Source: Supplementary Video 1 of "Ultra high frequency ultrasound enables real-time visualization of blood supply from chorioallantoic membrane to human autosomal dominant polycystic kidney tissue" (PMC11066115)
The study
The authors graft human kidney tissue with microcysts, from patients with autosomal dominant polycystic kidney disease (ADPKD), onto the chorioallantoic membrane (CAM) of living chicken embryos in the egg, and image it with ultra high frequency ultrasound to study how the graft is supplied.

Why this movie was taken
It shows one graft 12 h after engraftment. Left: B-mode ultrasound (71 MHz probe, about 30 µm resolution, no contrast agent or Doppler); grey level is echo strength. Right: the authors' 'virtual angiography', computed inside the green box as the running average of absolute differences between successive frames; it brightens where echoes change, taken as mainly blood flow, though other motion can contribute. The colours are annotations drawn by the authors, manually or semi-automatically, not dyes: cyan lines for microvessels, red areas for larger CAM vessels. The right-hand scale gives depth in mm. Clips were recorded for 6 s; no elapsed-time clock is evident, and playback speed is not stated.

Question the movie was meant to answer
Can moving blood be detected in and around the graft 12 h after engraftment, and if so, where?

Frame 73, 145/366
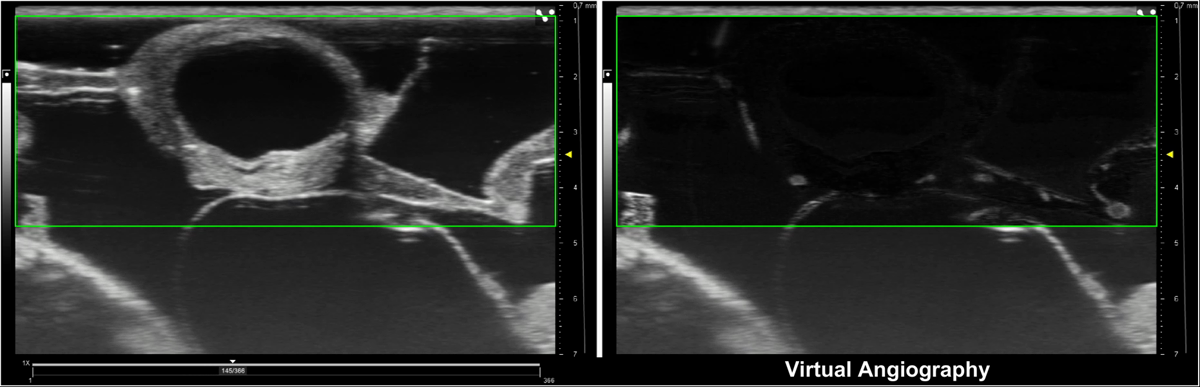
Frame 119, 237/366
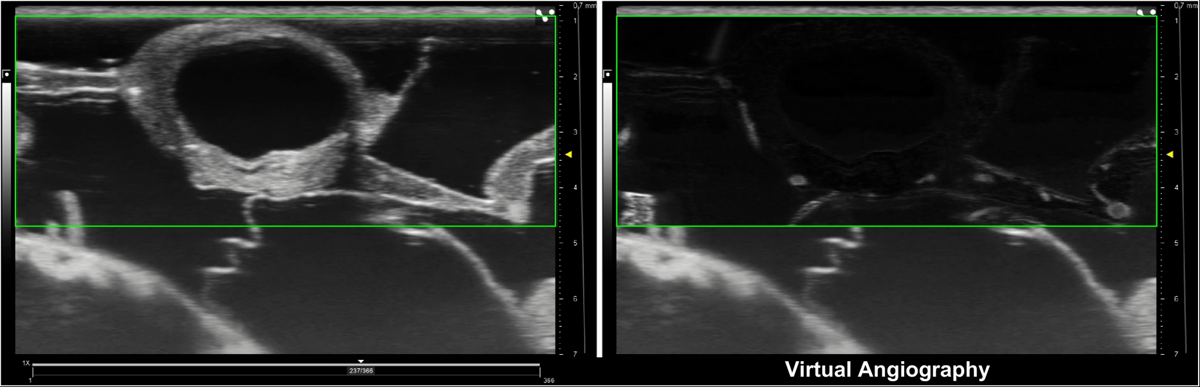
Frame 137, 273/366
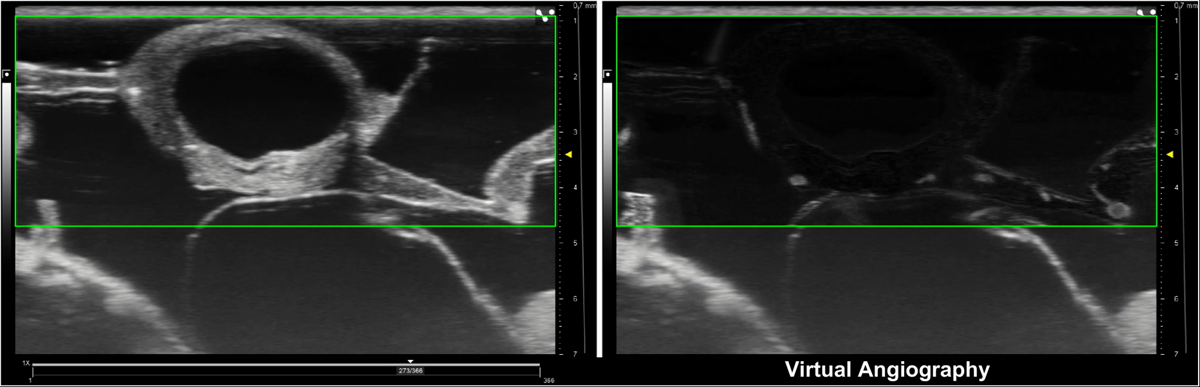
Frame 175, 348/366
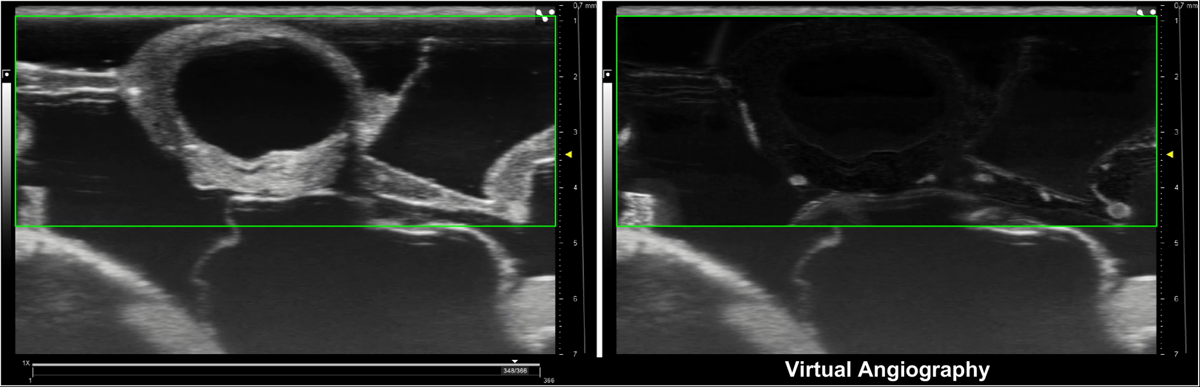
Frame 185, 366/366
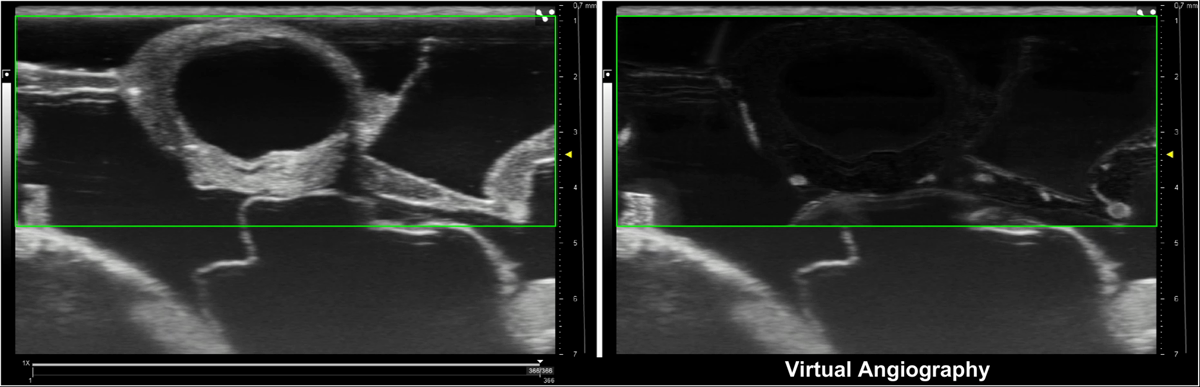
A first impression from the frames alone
All marked flow may lie on one CAM path running around the underside of the graft, so blood may not yet have entered the human tissue. Frames: the CAM sheet meets one flank high up, about a millimetre or more above where the sheet on the other side meets the base. The flank band, the two basal vessels, the attachment vessel and the far disc lie roughly along the outline that would join the two sheets under the graft. No marked vessel leaves this outline toward the cyst. Inference: the flank microvessel could be in CAM wrapping the graft rather than just inside its rim. The movie would then show a host cradle of vessels, and inosculation would not be needed at 12 h. No host-graft boundary is visible, so a vessel in the human rim remains possible.

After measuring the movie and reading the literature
Twelve-hour graft flow seen only near the rim
In both 12-hour ultrasound movies, detectable blood flow stays within about 0.3 mm of the human graft's outer edge, where the chick membrane may be cupping it, so these movies alone do not show blood entering human tissue, although other stains in the paper suggest that some does.

The test that would decide this, a section through the flank registered to the ultrasound and stained for chicken and human endothelium, is absent, and the boundary between chick membrane (CAM) and graft cannot be seen. What follows is therefore about where flow is detected; tissue identity is inferred.

A graft sinks into the CAM, whose capillary layer then faces it (established anatomy), so vessels hugging a graft can look like vessels inside it. The step in attachment is real, about 1.6 mm. Recomputing frame-to-frame change, flow-like signal occupies 6.4% of the outer 0.3 mm and 0.04% of deeper solid tissue, and shifting the outline by 3 px does not change that picture. The second 12-h movie agrees: 2 of 2 show detectable flow only near the rim. In the second, though, the rim signal is weak and much of it is on the free side.

'One path' is not confirmed. Flow is missing between flank and left corner and along the base.

Is the flank line in CAM? For: it lines up with the flow layer of the left sheet, and at the top lies 0.22-0.23 mm from the outer surface, as that layer does next to the graft. Fig 5A shows such a cradle in a 12-h sample. Against: the line comes to 0.04 mm from the edge lower down, so the CAM would have to thin sharply, and the gaps are unexplained. I give CAM about 65%.

Absence of deep flow is limited by sensitivity. A copy of the flank signal is recovered deep in the graft at three-quarters strength or more, is marginal at half and missed at a quarter. The Day 2 control is mixed. Deep loops are visible by eye and at three times the median (1.9-3.7% of the deep cap, against at most 0.18% in either 12-h movie), but none pass that movie's own noise threshold. Weak deep flow could be missed at 12 h too.

The paper reads this movie as microvessels penetrating the graft and flow through an anastomosis. The movie alone does not show that. The claim that no blood has entered is not supported either, since the paper presents chick cells in graft vessels and lectin-labelled human vessels at 12 h. Peripheral anastomosis is a known route for organ grafts.

What is new is small: a measured limit on what these 2 movies can show. It does not extend to other grafts, planes or times.

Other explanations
1. Flank line is a vessel in the human rim (about 30%). For: no visible boundary; the line approaches the outer edge to 0.04 mm, leaving little room for CAM outside it; Figs 7-8 report lectin-labelled and chick-cell-containing human vessels at 12 h. Against: alignment and depth match with the sheet's flow layer at the top; no branch inward. 
2. Motion artefact (about 5% for flank and corner vessels). For: differencing also lights up embryo and membrane. Against: narrow line beside a stable wall, fast speckle turnover. 
3. Weak deep flow is missed (about 50%, compatible with either reading above). For: quarter-strength signals are missed and half-strength is marginal; single plane; the Day 2 loops seen by eye fail the own-SD thresholds too, so this test can miss real deep flow. Against: flank-strength flow would be found; at 3x median, deep activity is 0.1-0.18% in the main movie, 0.06-0.17% in Video 2 and 1.9-3.7% on Day 2.

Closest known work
Nearest: PMC11066115 (source, opened): same movie, and the 12-h cradle in Fig 5A; it reads the ultrasound vessels as penetrating. Left as new: only the measurement that detectable flow in its 2 12-h movies stays in the outer 0.3 mm, and that the movies alone therefore do not establish entry. 
PMC9330914 (passages opened): same model at about one week, cystic tissue 'surrounded by the CAM', chick erythrocytes in human CD31 vessels; no 12-h flow imaging. 
PMC12893948 (passages opened): review; peripheral host-donor anastomosis is the main route for embryonic organ grafts, CAM sprouts for tumours; no 12-h ultrasound. 
PMC9277080 (passages opened): mouse kidney on CAM, vessels entering from CAM after 3 days. 
PMC7596505 (passages opened): Doppler of CAM tumours, later days; cites ingrowth from day 2-5. 
Kunzi-Rapp skin grafts (2-3 days) known only through the source's discussion.

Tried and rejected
Continuous path: rejected. No entry at 12 h: not supported (Figs 4, 5, 7, 8). Flow direction from kymographs: best lag zero in all segments, so continuity of flow between sheet and flank is untested. Day 2 as positive control: mixed; 8.8% and 2.7% of the deep cap at Day 1 absolute thresholds, but its background is higher (1.2-1.4 against 0.8-1.0) and at its own 5 and 8 SD deep flow is 0% in 3 of 3 windows; 3x median gives 1.9-3.7%. The Day 2 cap outline is hand-drawn and may include overgrown CAM. Injection boxes held existing rim signal (93 and 37 px at zero), so only the gain counts. First version compared flank depth with sheet thickness incompletely; a check gives the proper sheet value and shows a match at the top of the flank only.

